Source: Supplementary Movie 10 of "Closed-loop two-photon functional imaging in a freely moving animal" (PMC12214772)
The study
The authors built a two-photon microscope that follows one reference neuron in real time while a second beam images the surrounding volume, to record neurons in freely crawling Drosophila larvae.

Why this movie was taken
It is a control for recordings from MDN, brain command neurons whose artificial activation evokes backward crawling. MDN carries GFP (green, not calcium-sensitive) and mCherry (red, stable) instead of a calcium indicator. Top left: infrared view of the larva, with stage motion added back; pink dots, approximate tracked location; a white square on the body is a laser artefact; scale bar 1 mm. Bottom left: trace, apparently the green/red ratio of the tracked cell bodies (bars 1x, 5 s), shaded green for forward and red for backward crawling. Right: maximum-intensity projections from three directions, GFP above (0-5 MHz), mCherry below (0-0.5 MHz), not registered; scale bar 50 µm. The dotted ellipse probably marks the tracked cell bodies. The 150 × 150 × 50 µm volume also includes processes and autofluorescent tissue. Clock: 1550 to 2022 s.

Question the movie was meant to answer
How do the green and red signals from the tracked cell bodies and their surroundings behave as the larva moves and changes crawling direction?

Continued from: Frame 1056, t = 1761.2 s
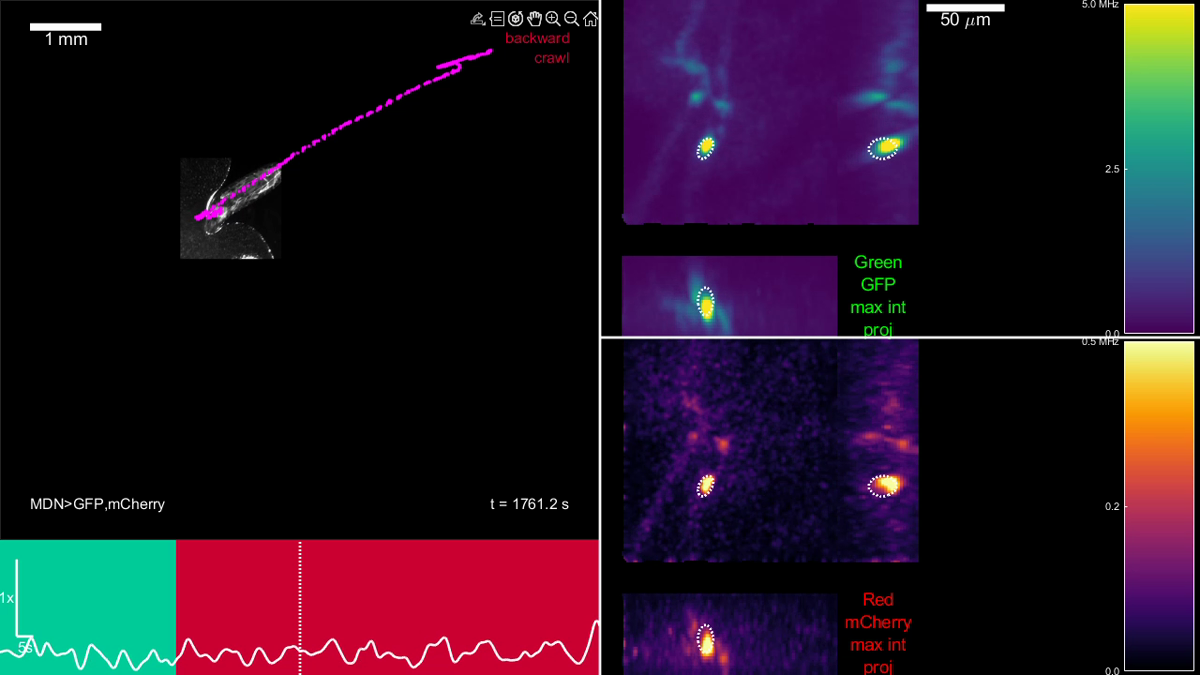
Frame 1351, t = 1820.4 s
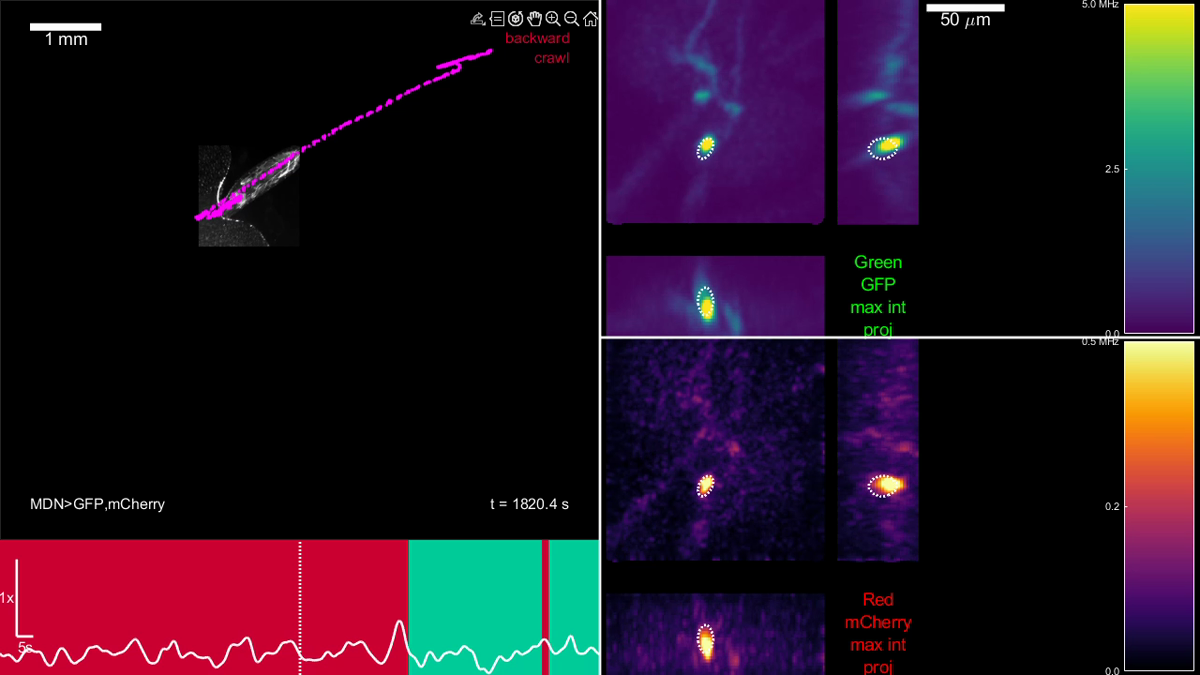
The larva keeps backing up, but only about 0.35 mm in a minute. It moves in separate steps of about 0.1 mm near 1769, 1779, 1790, 1800 and 1814 s, waits some 10 s between them and often creeps forward a little, so the retreat is slow mainly because backward waves are rare. MDN's green/red ratio rises by up to 0.3-0.4 of the 1x bar after most of these steps, usually peaking within about 2-5 s, and falls between them. In a calcium recording, this would pass for wave-locked MDN firing; with inert proteins, it is movement carried into the signal.

Each step seems to rock the brain. Background grain rises through the whole volume in both channels at each step, so the change reaches beyond the soma. The long straight strands fade near the steps at about 1771, 1779, 1791 and 1800 s and return in the pauses, in both channels. The rearrangement seen earlier is therefore recurring rather than lasting.

A diffuse mCherry patch beside the soma appears at several of the same moments (about 1771, 1779 and 1800 s) with only a faint GFP counterpart. It is probably autofluorescent tissue brought into view by the tilt, perhaps the same strand seen more end-on. The tracked soma stays bright in both channels.

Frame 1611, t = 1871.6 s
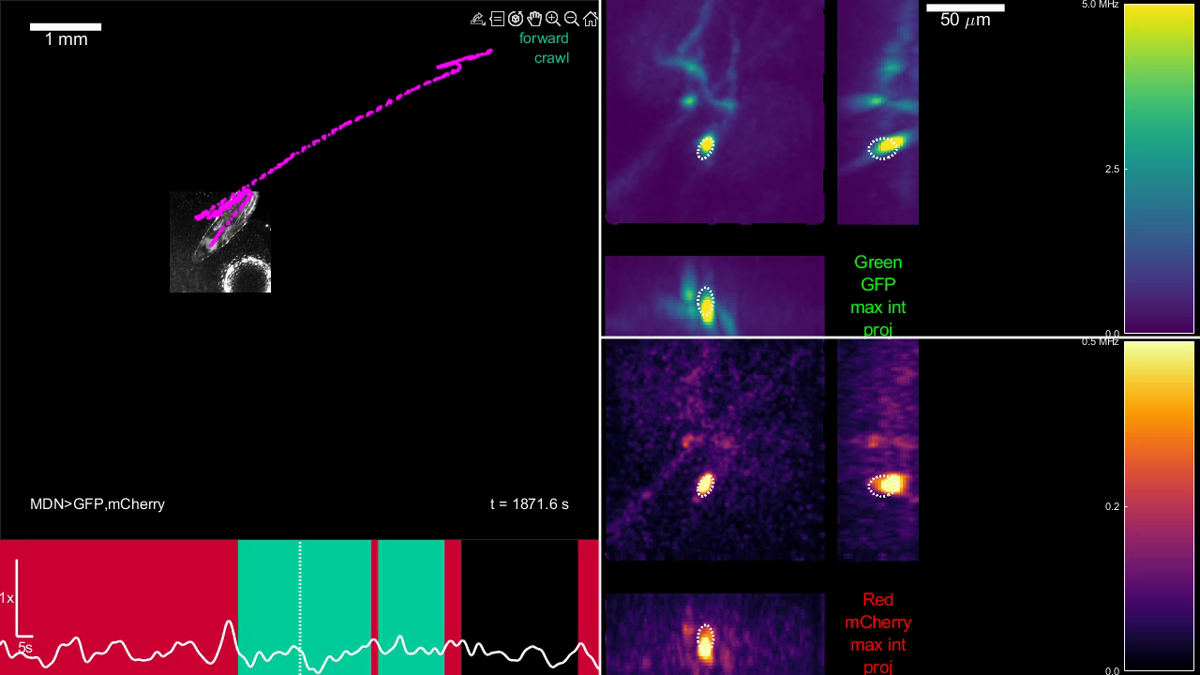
The larva takes two last backward steps, near 1832 and 1847 s. It then bends its head at about 1850 s, pushes forward between the curved edges by about 1853-1855 s and crawls roughly 0.85 mm on a new heading. MDN's green/red ratio crests about 6 s after the first step. After the second it rises by about 0.55 of the 1x bar to the tallest peak so far, at 1850 s, 3 s before the scored switch, and falls to ordinary ripples as forward crawling begins. In a calcium recording, this could pass for MDN firing at the end of a retreat. Here it accompanies the last backward wave and the head bend, so movement is the likeliest source.

The brain turns with the bending head. Between 1846 and 1853 s, the neighbouring body swings about 25° around the tracked soma, some 12 µm sideways at a constant distance, and emerges beside it in the depth view. It stays there through forward crawling while the ratio returns low, so the act of turning, rather than the new pose, goes with the peak. Soma mCherry is patchier near the peak but refills by 1864 s, favouring reversible optics.

The diagonal strand persists in both channels along the body axis and is probably autofluorescent. The bright ring now passing beside the larva looks like a bubble or droplet.

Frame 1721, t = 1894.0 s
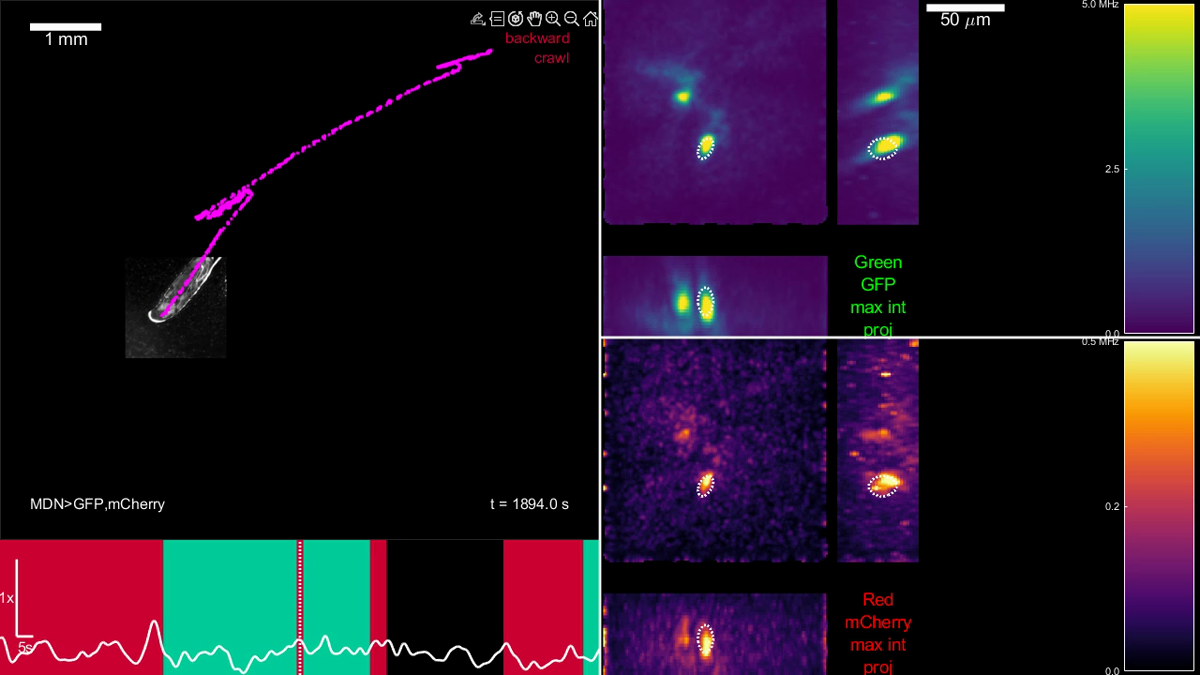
The larva keeps crawling forward for a little over 1 mm and passes the ring-shaped edge beside it. At about 1893 s it begins a very brief backward bout with no measurable retreat and no edge close to its head, so nothing visible triggers it. MDN's green/red ratio dips near 1877 s to its lowest value so far, then climbs in ripples by roughly 0.4 of the 1x bar to a crest at the reversal. Most of that climb happens during steady forward crawling, so it is a slow drift as much as a response to the switch, although in a calcium recording it could pass for MDN ramping up to a reversal.

The brain probably tilts or shifts in depth at the reversal. The neighbouring body stays dim through 1890.8 s, then by 1894 s is compact and brighter in both channels, some 10 µm nearer the tracked soma's depth, and has begun to swing around the soma. Meanwhile the diagonal strand and fine branches fade. Inert label cannot appear that fast, so a new pose is likelier. The tracked soma's mCherry shrinks sharply while its GFP stays bright, which could contribute to the crest.

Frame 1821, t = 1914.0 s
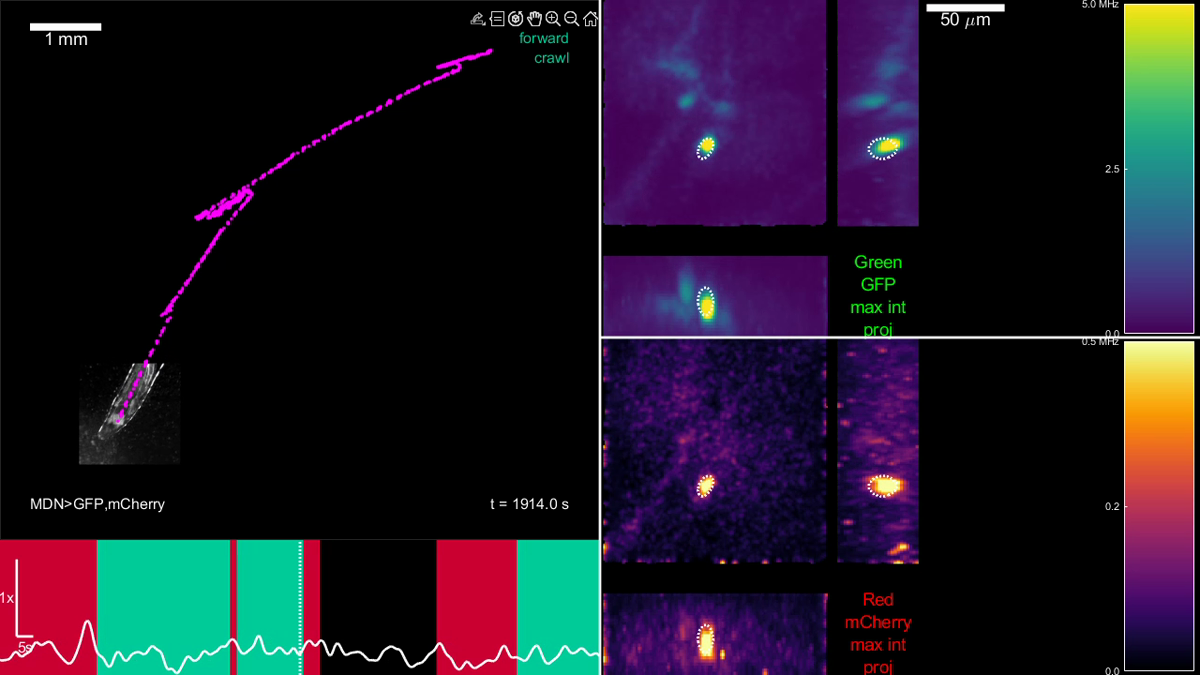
The larva's backward bout lasts only about 2 s. It then crawls forward about 1.5 mm in 20 s, clearly faster than before, and its blunt front end at the reversal becomes tapered, probably as a retracted head extends again. MDN's green/red ratio rises by about a quarter of the 1x bar to a peak near 1901 s, well into this forward bout, then subsides. The peak falls within the fastest part of the run, at about 110 µm/s, so vigorous forward movement can probably raise the ratio too, not only backward crawling.

The brain probably turns with the head and tilts back out of its reversal pose. The neighbouring body reaches its furthest swing around the tracked soma by 1896-1897 s, about 20° beyond its position before the reversal, and returns most of the way by 1912 s. Bright at 1894 s, it dims in both channels by 1897 s and stays dim, so its brightening was brief. The diagonal strand returns more slowly, clear in GFP and faintly matched in mCherry by about 1911-1914 s. The tracked soma's mCherry fills the ellipse again, favouring reversible optics over bleaching, while its GFP remains off-centre in depth.

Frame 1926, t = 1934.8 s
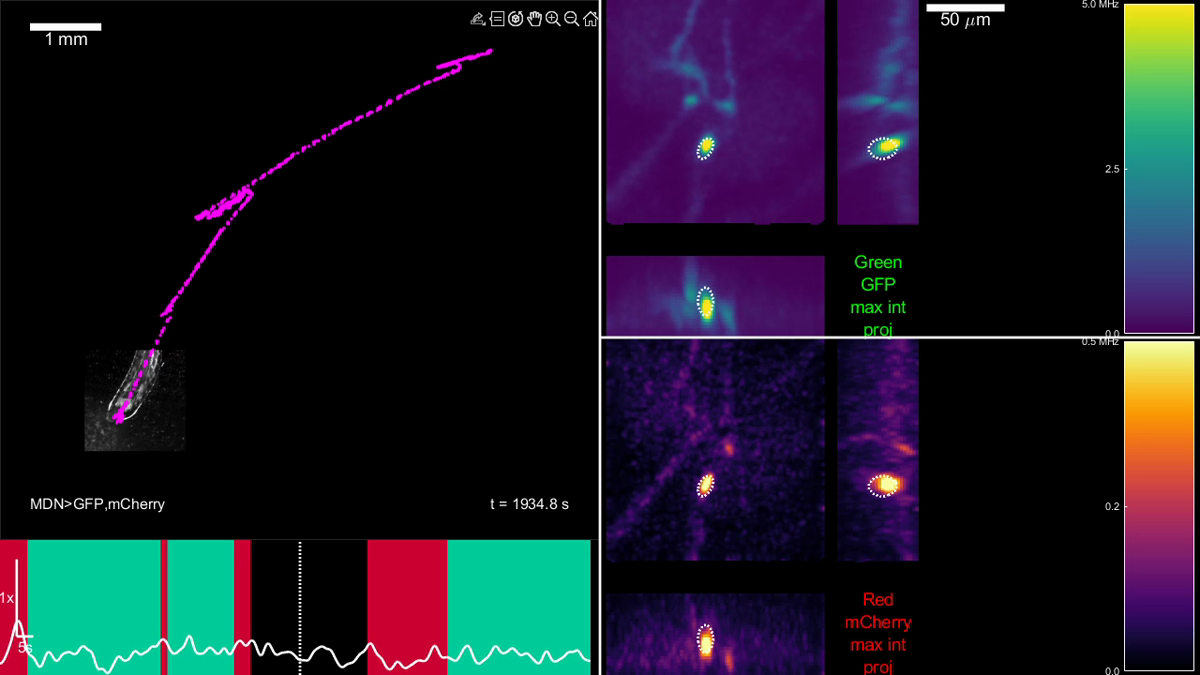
The larva starts a backward bout at about 1915 s and by 1920 s enters a stretch scored as neither direction. It is not stationary: it slips back in steps of about 0.14 mm near 1924 and 1931 s, after a smaller one at 1916 s, a quarter of a millimetre in all. Its front end turns blunt at these steps and tapers between them, as expected if each backward wave begins with head retraction. MDN's green/red ratio crests with the steps, at 1917-1920 s and 1925 s, and weakly near 1931 s, then falls into a trough as the larva rests. In a calcium recording, the first crest could pass for MDN firing at the onset of backward crawling; here it again follows body movement.

The brain reaches a quieter pose by 1934.8 s. The long diagonal strand and the line beyond the soma sharpen while background falls. Their GFP is only about 4-7 times their mCherry signal, like unlabelled-looking brain background, whereas the neighbouring body, branched strands and right-hand node reach about 12-19 times. The diagonal is therefore probably autofluorescent tissue, while the other structures are likely MDN. The tracked soma's GFP core shrinks while its mCherry stays bright, fitting the ratio trough without any change in firing.

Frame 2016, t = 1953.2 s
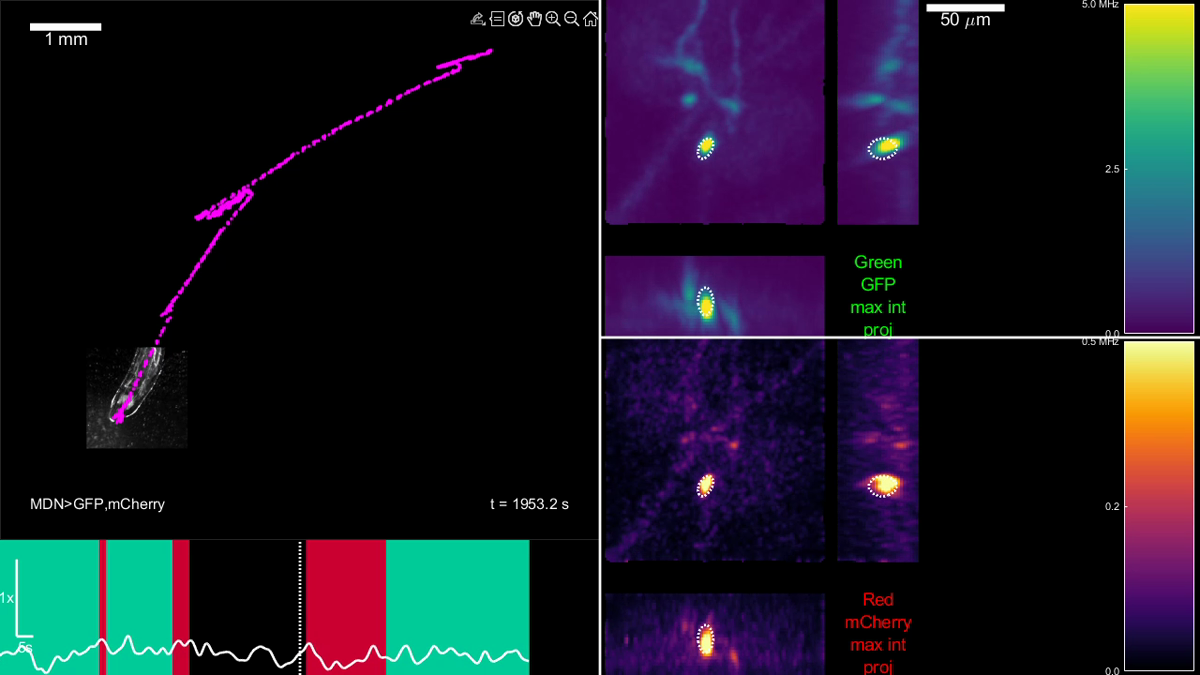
The larva, still scored as neither forward nor backward, slips back by about 0.12 mm around 1940-1943 s, creeps forward again, and is just beginning another backward step at 1953 s, so it makes almost no net progress. MDN's green/red ratio crests with the first step near 1941 s, falls to a trough near 1947 s while the larva rests, and climbs again by 1953 s, a swing of nearly 0.3 of the 1x bar. In a calcium recording, this last rise could pass for MDN preparing a retreat. Here it shows that even a ramp ahead of a movement can be non-neural, perhaps because muscles tense and shift the brain before the body visibly moves.

The brain probably keeps flexing while the body stays nearly put. The diagonal strand fades in mCherry by 1941 s, while diffuse mCherry patches appear around 1941-1944 s without clear GFP partners, probably autofluorescent tissue rocked into view by the step. Crossing strands then return by 1947-1950 s. The neighbouring body ends rounder and better separated in GFP, and the right-hand node keeps its mCherry match. The tracked soma's mCherry shrinks near the 1941 s crest and refills afterward, again favouring reversible optical change or imperfect overlap.

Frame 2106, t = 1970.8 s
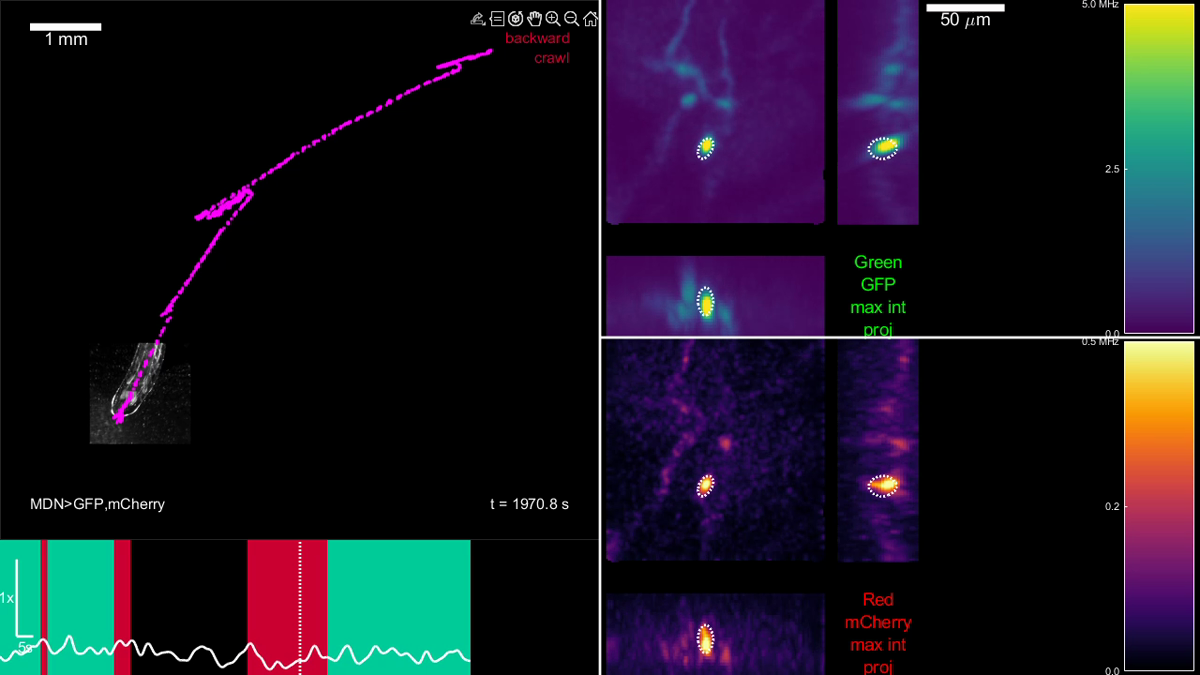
The larva begins its scored backward bout at about 1955 s, completing a backward step of about 0.1 mm by 1956 s, then creeps forward slightly and hardly moves until about 1969 s. Little retreat therefore takes place during most of this bout. MDN's green/red ratio crests with the step, at its onset, then falls by about 0.3 of the 1x bar to troughs near 1962 and 1966 s and stays low while the larva is still. In a calcium recording, this could pass for MDN triggering a retreat and then falling silent; here both phases are non-neural, and the ratio is low when the body is quiet although the bout is still scored as backward.

The brain probably keeps its pose for most of the bout, then flexes abruptly. The long, straight diagonal strand persists through 1967.6 s, but by 1970.8 s a steeper, sinuous strand lies beside the tracked soma in both channels as the larva stirs again. It is probably the same axial, autofluorescent tissue, bent; matching shape in both colours does not by itself show MDN label. The tracked soma's mCherry shrinks at the same time while the ratio stays low, so mCherry shrinkage in the projections does not reliably predict a crest.

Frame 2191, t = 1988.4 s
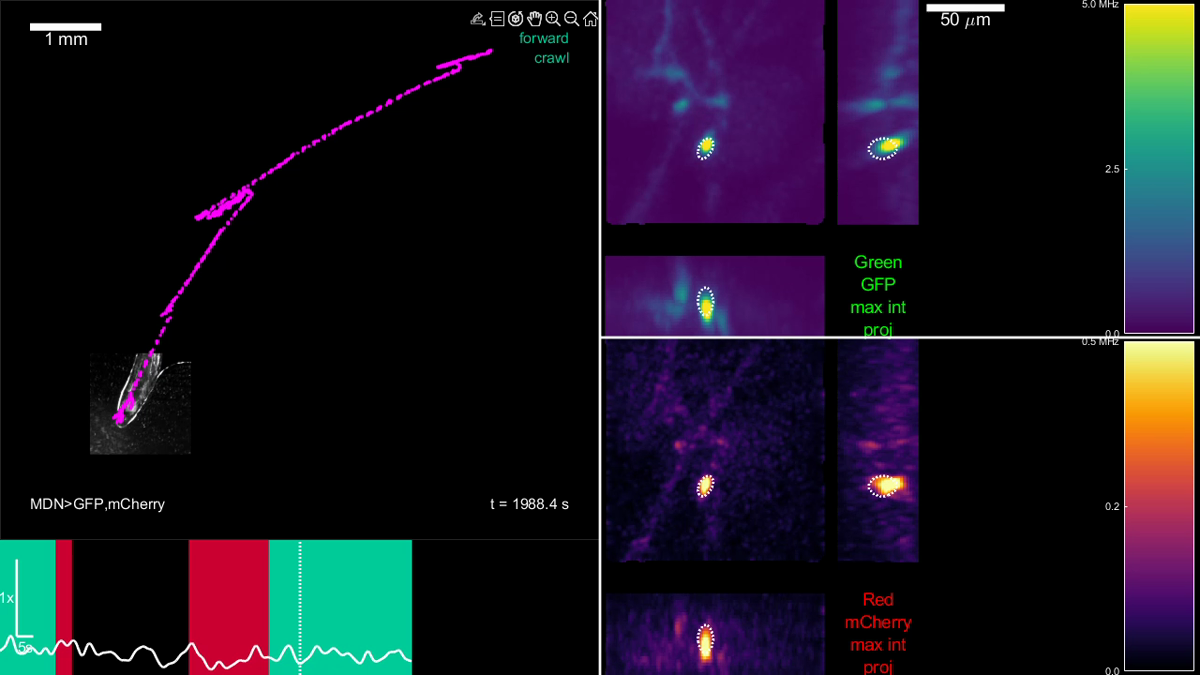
The larva finishes its retreat and is scored as crawling forward from about 1979 s, although its tracked brain already begins to edge forward at about 1976 s. It moves only about 0.1 mm in all. MDN's green/red ratio crests near 1975 s, about 4 s before the scored switch and 0.3 of the 1x bar above the preceding trough. It then makes an equal crest near 1985 s, in slow forward crawling, and falls to a trough by 1988 s. In a calcium recording, the first could pass for firing that ends with the retreat; the second shows that the same change occurs on the other side of the switch.

The brain turns by about 10° around 1973-1977 s, judged from the neighbouring body's swing around the tracked soma, so the first crest accompanies a change of pose that starts before the scored switch. The steep, sinuous strand gives way to long straight diagonals by about 1982 s in both channels, probably autofluorescent tissue along the body axis. The neighbouring body and right-hand node show paired mCherry spots around 1979-1982 s, strengthening the case that these are labelled MDN. The tracked soma's mCherry refills its ellipse, and it remains off-centre in depth in GFP.

A new curved edge appears beside the rear body only after the switch, so it cannot be the trigger.

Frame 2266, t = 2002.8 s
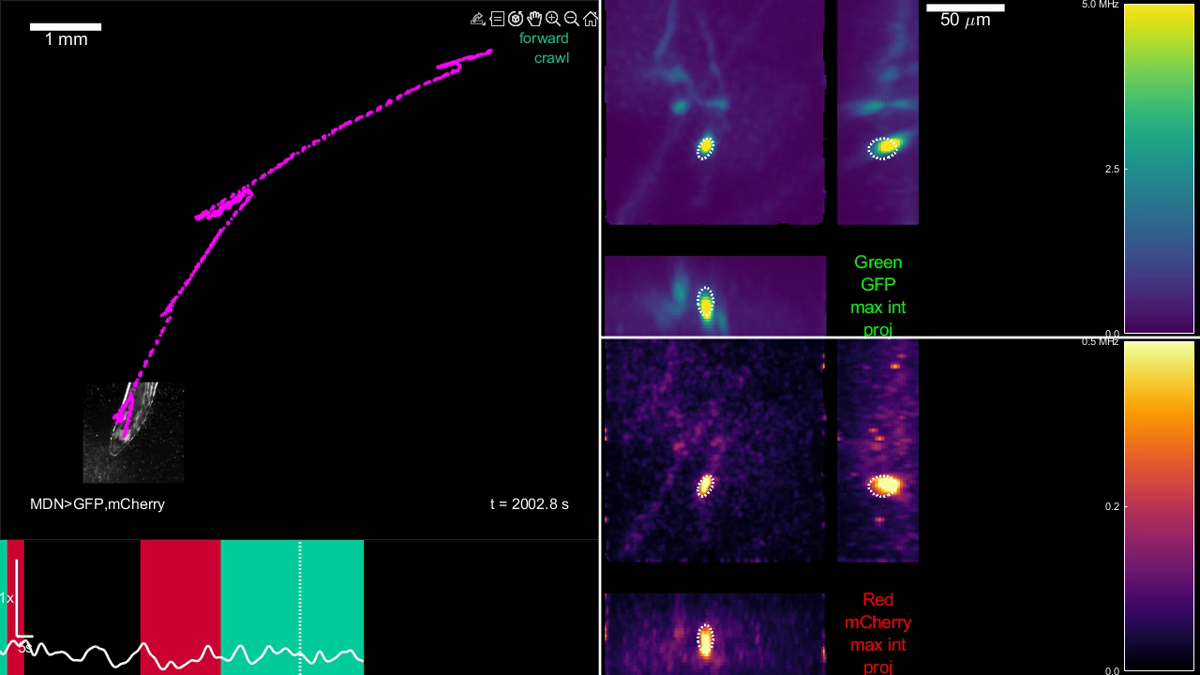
The larva keeps crawling forward for about 0.4 mm, at about 30 µm/s, faster than just after the switch but still well below its earlier forward speed, so its waves are probably regaining grip. MDN's green/red ratio climbs from the 1988 s trough to a small crest near 1994 s and then ripples, by about 0.15-0.2 of the 1x bar. With inert proteins, this is again the non-neural background of forward crawling, without a large peak.

The brain probably holds a fairly steady pose. MDN's neighbouring body and right-hand node, and the diagonal strand that is probably autofluorescent, keep nearly the same arrangement, with the neighbour staying at the same angle and distance from the tracked soma. The tracked soma stays bright and off-centre in depth. Its mCherry also keeps filling most of the ellipse, which fits the modest ripples. mCherry in the diagonal is clearest around 1995-1998 s and weaker by 2002.8 s, while GFP there barely changes, so photon noise probably limits the dim red signal. The new mCherry spots at the volume edge have no GFP partners and are probably noise too.

